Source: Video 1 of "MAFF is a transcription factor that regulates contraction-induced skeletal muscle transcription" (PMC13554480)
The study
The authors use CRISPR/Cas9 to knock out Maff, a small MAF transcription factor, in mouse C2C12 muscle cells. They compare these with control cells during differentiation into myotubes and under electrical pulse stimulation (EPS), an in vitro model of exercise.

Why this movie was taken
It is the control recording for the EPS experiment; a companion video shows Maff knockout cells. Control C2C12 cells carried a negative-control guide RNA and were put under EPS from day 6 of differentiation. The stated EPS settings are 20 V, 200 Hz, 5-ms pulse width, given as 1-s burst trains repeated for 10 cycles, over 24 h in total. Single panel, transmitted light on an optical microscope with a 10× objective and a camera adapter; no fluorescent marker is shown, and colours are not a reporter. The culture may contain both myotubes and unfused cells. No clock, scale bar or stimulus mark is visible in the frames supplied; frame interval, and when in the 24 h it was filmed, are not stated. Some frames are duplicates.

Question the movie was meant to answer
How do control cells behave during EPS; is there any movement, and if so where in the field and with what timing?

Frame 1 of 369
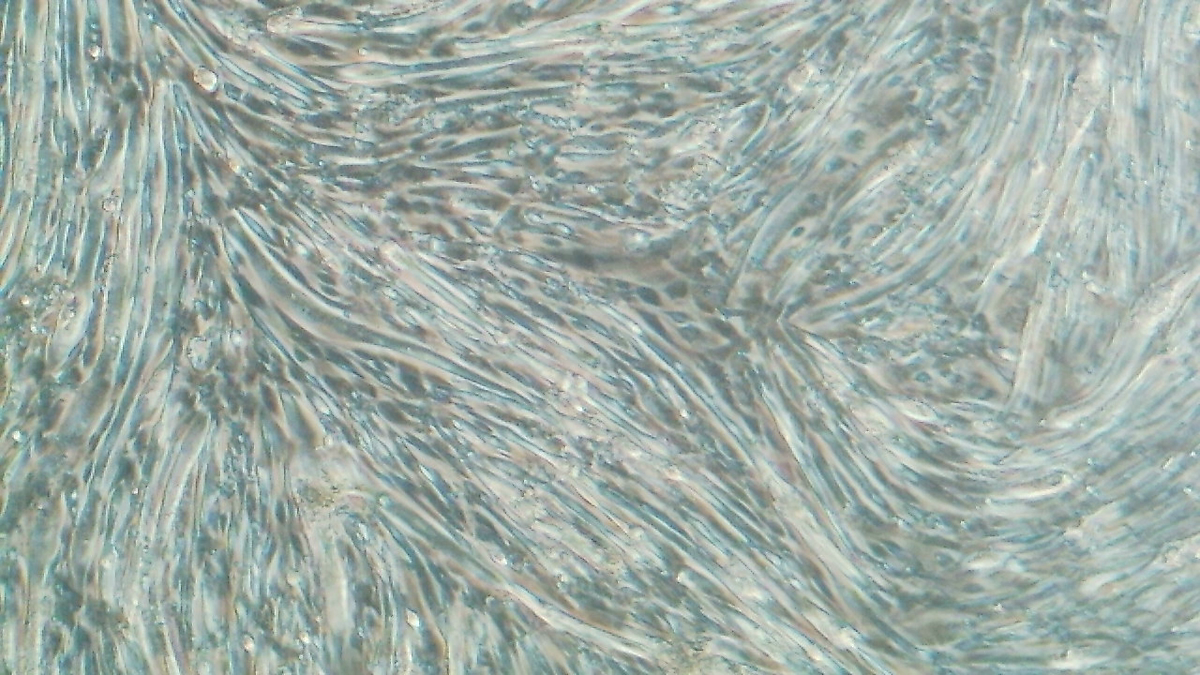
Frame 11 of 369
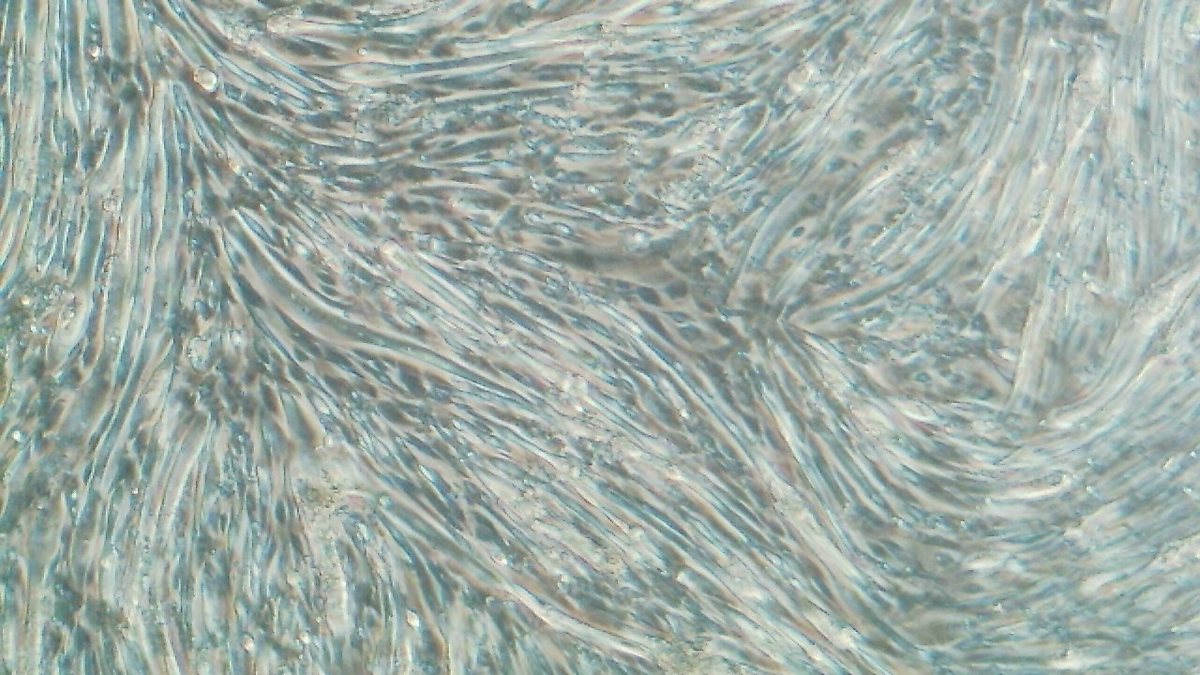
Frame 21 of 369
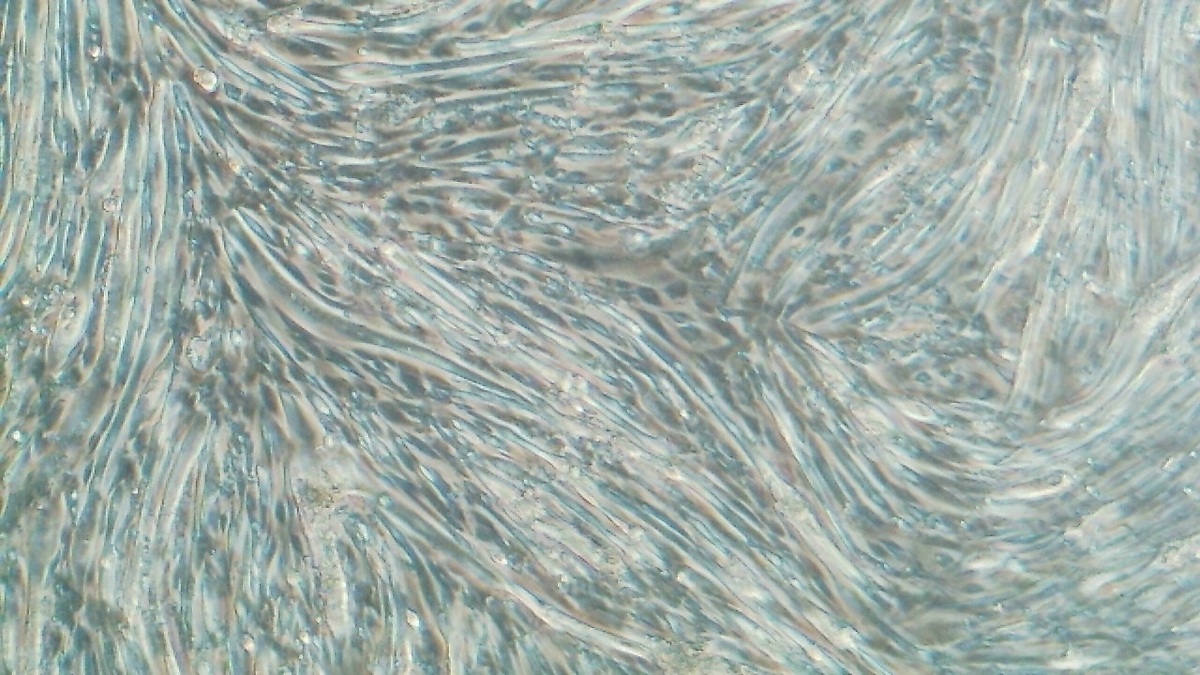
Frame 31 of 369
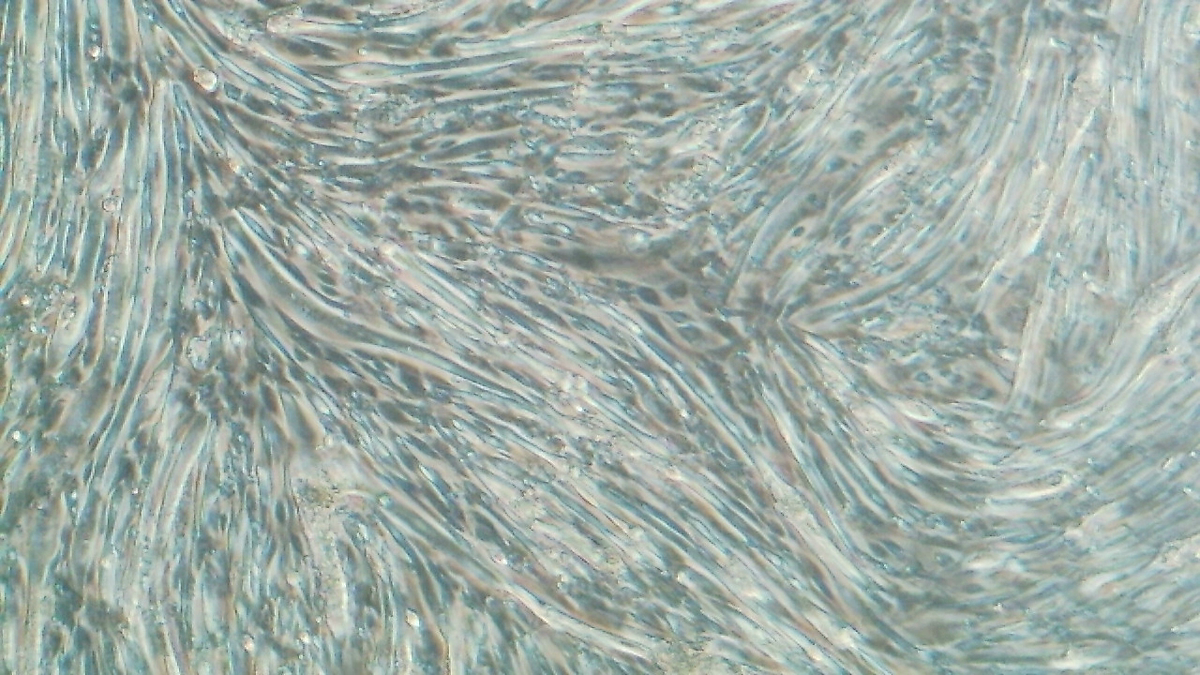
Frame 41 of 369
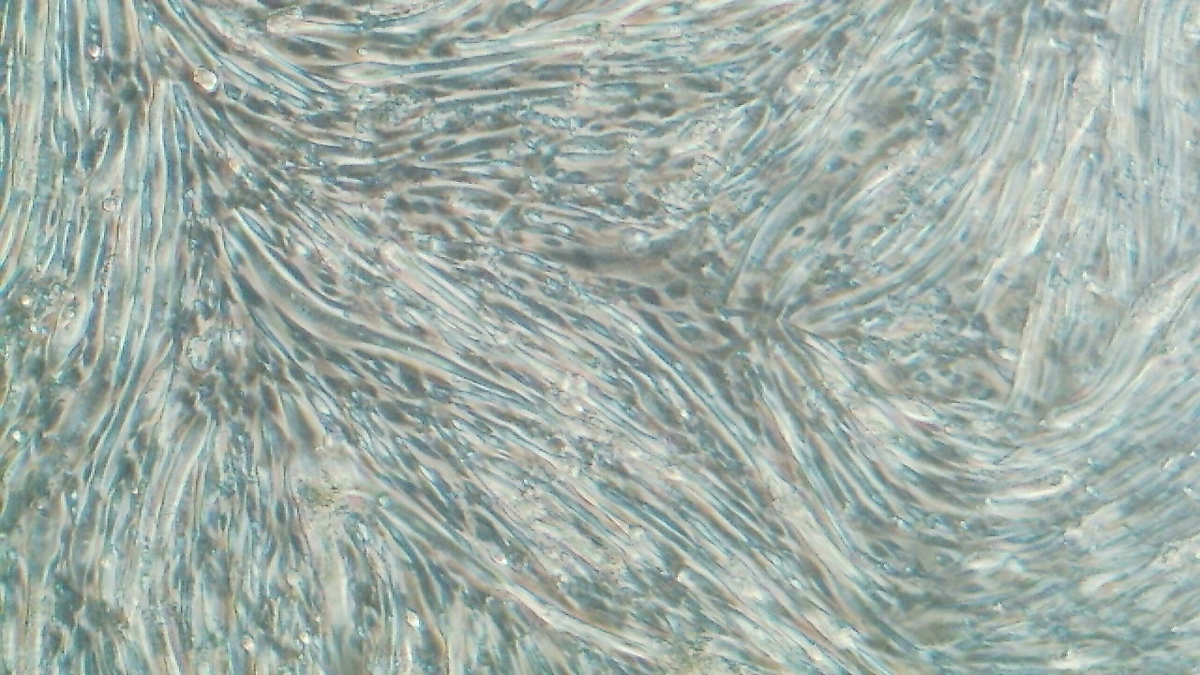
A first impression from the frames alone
Apparent beat-to-beat differences repeat every fourth beat, so they are probably sampling, and the repeat shows a very steady rhythm. The same sampled appearance returns about 160 frames later: 32/38 with 192/199 and 352/359, 77 with 237, 115 with 276, and the wide double block at 154-167 with 314-327. A beat of about 40 frames is then about 6.25 image updates of about 6.4 frames each, so four beats cycle through four sampling phases. Two things follow. Weak, full, early and late beats need not differ biologically. Irregular spontaneous beating would be unlikely to keep this repeat, so the regularity supports an external pacemaker more strongly than average spacing does. The four phases can also be interleaved to reconstruct one beat at finer time resolution than any single beat gives.

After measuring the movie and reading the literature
Beats look uneven because the camera undersamples them
In the control film, 7 of the 8 beating regions found automatically twitch on one steady rhythm whose apparent weak, strong, early and late beats are almost wholly explained by the camera catching each beat at one of four repeating moments, while one pale muscle cell departs a little from this.

The tests that would settle an external pacemaker (stimulator log, camera timestamps, an unstimulated culture) are not available. What follows shows a regular, undersampled rhythm; its cause is inferred.

Control C2C12 myotubes under electrical stimulation twitch about every 40 movie frames, and beats look weak, full, early or late in turn. The reader proposed that this is sampling. The file holds only 58 distinct images, one every 6.41 frames, after setting aside presumed codec keyframes every 40 frames. On those images the period is 6.250 updates (95% 6.245-6.256), so four beats take 25 updates. The signal repeats at lag 25 with r = 0.990, against 0.25 and 0.22 one update either side. Over eight complete beats, raw peaks range from 0.79 to 1.00, but fitted amplitudes have a CV of 3% and onsets scatter by 0.3% of a cycle. Each sampling phase is predicted from the other three with R2 0.989, so the phases do interleave.

Selecting moving regions without assuming a period, 8 of 13 follow this beat in Video 1; five show no fixed beat and were not explained. In the Maff-knockout movie, 10 of 10 follow it, with period 6.244 updates and lag-25 r = 0.986. Two cultures sharing a rhythm to about 0.1% points to the generator. The regularity argument alone is weaker: in Video 1 jitter of about 2.4% of a cycle is disfavoured, but in Video 2 cumulative jitter of about 3% matched the residual in 10.7% of simulations. Video 2 also has a timing shortfall near frame 184, and its update starts were corrected by hand. The near-equality of beat and keyframe spacing is not the cause, because the beats sit at different places relative to the keyframes in the two movies and shortening is visible in Video 1.

The pale myotube, named as clearest, is the exception among the eight: its onsets move later by 0.15-0.2 update and its apparent amplitude changes, and same-phase frames 34 and 195 differ visibly. Latency, attachment, shape and focus cannot be separated, and a small Video 2 region shows a similar slope in the other direction.

The paper reports only visible contractions. Its one supplement has nothing on timing, and no figure could be opened. Pulse-synchronised C2C12 contraction was already published with motion traces (PMC3534077). What remains is a caution: fold first, before comparing beat strength or timing in these two films.

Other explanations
1. Real four-beat alternation. For: sampling also repeats every four beats, so an alternation locked to it cannot be strictly separated. Against: each phase class is predicted by the other three through one smooth curve (R2 0.989 and 0.977), in two movies with different beat shapes. 0.03.
2. Spontaneous, unpaced rhythm. For: no unstimulated control; jitter up to about 2-3% not excluded; PMC3534077 reports a few spontaneously contracting day-5 myotubes. Against: one period across 8 and 10 regions and across two cultures. 0.08.
3. Codec or duplicate-frame artefact. For: presumed keyframes every 40 frames against a beat of about 40.06; jumps of 1.5-1.8 grey levels there. Against: beats sit at different places relative to the same frame-41 keyframe in the two movies (peak phase about 5.5 against 1.3 updates); local shortening is visible in Video 1. In the Video 2 crop I viewed movement is subtle, so there the evidence is numerical. 0.01.
4. Drift or focus. Slow components were removed and global shift is at most 0.05 px on the 3x-downsampled grid, so it does not make the beat. It may make the pale-myotube exception.
5. Dropped updates. Video 1 is uniform within about 0.5 frame apart from the first. Video 2 has a shortfall of about 1.4 frames near frame 184, which could be a camera timing fault or file timing; folding by update number assumes even camera spacing, which is untested.

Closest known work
Nearest: PMC3534077 (opened, passages), C2C12 under 1-Hz EPS with motion-analyser traces synchronised with pulses and stopped with the generator. Same: field-wide rhythmic contraction of stimulated C2C12. Differs: stimulus record present; no sampling-phase folding or jitter estimate in the passages read.
PMC13394671 (opened, passages): EPS review of 54 C2C12 studies, 4 with movement index or video analysis; no sampling analysis in passages read.
Searches on aliasing, interleaving and frame rate returned mainly MRI and general muscle papers, not opened. Folding and interleaving a periodic signal is standard by general knowledge.
What is left as new: only the measured 6.25-update sampling cycle of these two files and the caution it gives for reading them; no new biology shown.

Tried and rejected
Counting every jump as a new image (presumed keyframes). First Video 2 indexing lost or misplaced an update near frames 121 and 184 and gave false jitter of 0.30 update (R2 0.87-0.88); corrected with explicit update starts in a check. I chose those starts by hand from the a check list, so Video 2 is less independent than Video 1. Periods of 6.0 and 6.4 updates. Conversion to seconds: no reliable frame rate. The pale myotube as the best example. 'All contracting myotubes' narrowed to 7 of 8 beating regions; regions are not proved to be single myotubes.

